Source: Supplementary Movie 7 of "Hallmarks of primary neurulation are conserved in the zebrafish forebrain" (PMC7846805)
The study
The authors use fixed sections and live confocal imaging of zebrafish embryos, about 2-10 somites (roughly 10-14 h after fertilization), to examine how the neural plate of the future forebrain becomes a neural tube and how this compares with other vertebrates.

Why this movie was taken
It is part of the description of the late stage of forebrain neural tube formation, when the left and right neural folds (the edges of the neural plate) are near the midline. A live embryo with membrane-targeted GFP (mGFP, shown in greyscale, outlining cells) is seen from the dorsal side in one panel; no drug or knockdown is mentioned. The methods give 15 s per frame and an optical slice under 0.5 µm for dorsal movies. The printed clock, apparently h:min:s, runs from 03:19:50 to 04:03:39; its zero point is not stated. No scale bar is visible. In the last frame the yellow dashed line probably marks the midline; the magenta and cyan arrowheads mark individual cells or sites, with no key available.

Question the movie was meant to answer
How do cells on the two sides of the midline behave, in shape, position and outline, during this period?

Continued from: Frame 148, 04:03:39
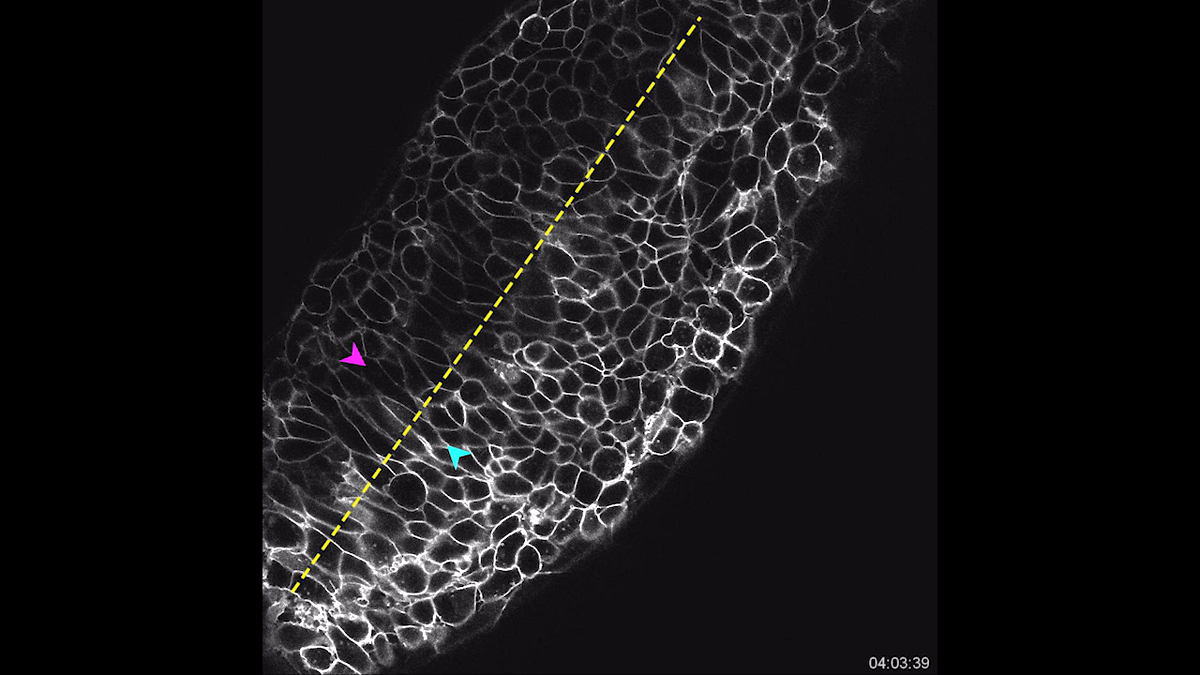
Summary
In the late forebrain neural plate, neural cells near the midline stay stretched across it, send protrusions over the opposite side and come to interlock. Strongly labelled medial ends repeatedly extend spikes, tufts and veils of mGFP-rich membrane over dim neighbours, each burst lasting minutes (for example 03:34:19 to 03:36:42, 03:39:16 to 03:44:24 and 03:50:05 to 03:52:17), at several places along the midline. The medial tips of the first marked cell and the dim cell facing it barely overlap at 03:33:13, overlap by about a third of a spindle at 03:50:27 and by more than half from 03:58:09. Meanwhile the whole tissue drifts obliquely, and the two flanks come only about 6% closer in 44 minutes.

Proliferation continues throughout. Cells divide in the better-labelled flank (about 03:25 and 03:45), at its edge (about 03:53), near the midline (about 03:39 and 04:02) and on the dimmer flank (about 03:50), while the surrounding sheet stays connected. Blebbing or convoluted membranes recur near the edge without a proven death.

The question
The movie answers much of it. Cells near the midline are narrow spindles pointing across it, with restless, protrusive medial ends, while flank cells are mostly polygonal and some round up to divide. Comparing 03:33:13, 03:50:27 and 04:03:39 shows dim and strongly labelled spindles slotting between each other; the arrowheads mark the lateral ends, which keep their spacing while the medial tips pass. In the last frame these tips lie on opposite sides of the drawn line. Forebrain neuroectoderm has been reported to send filopodia to the opposite side (PMC10659374), and hindbrain neural plate cells protrude mostly toward the midline (PMC12509490), which agrees. Because strong label over dim cells is easy to see and the reverse is not, protrusion from the dimmer side cannot be judged. A single membrane-labelled slice cannot show actin, adhesion, force or final fusion, and changing depth may exaggerate the overlap.

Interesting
First, protrusions come in bursts at the medial ends before and during interlocking. They may find and grip cells of the opposite side, as protrusions help fuse the mouse neural folds, where they come from surface ectoderm (PMC4846376). I am fairly confident they are protrusions and unsure of their role. F-actin and N-cadherin reporters in mosaic cells, with Rac1 or Cdc42 blocked on one side, would test it.

Second, interlocking advances far more than the flanks converge, and one round cell near the midline becomes a pointed spindle without dividing (03:46 to 03:53). Local crawling between neighbours may therefore join the sides, more than a push from the flanks. My confidence is moderate; fast z-stacks of differently coloured left and right cells would separate it from depth changes.

Third, cells radiate from a point on each flank, roughly mirrored across the midline, and the two points end about 5% closer. These rosettes may be sites of apical constriction or of cell exchange. I am confident they exist and unsure of their cause; imaging myosin and ZO-1 in 3D, then ablating their centres, would test it.

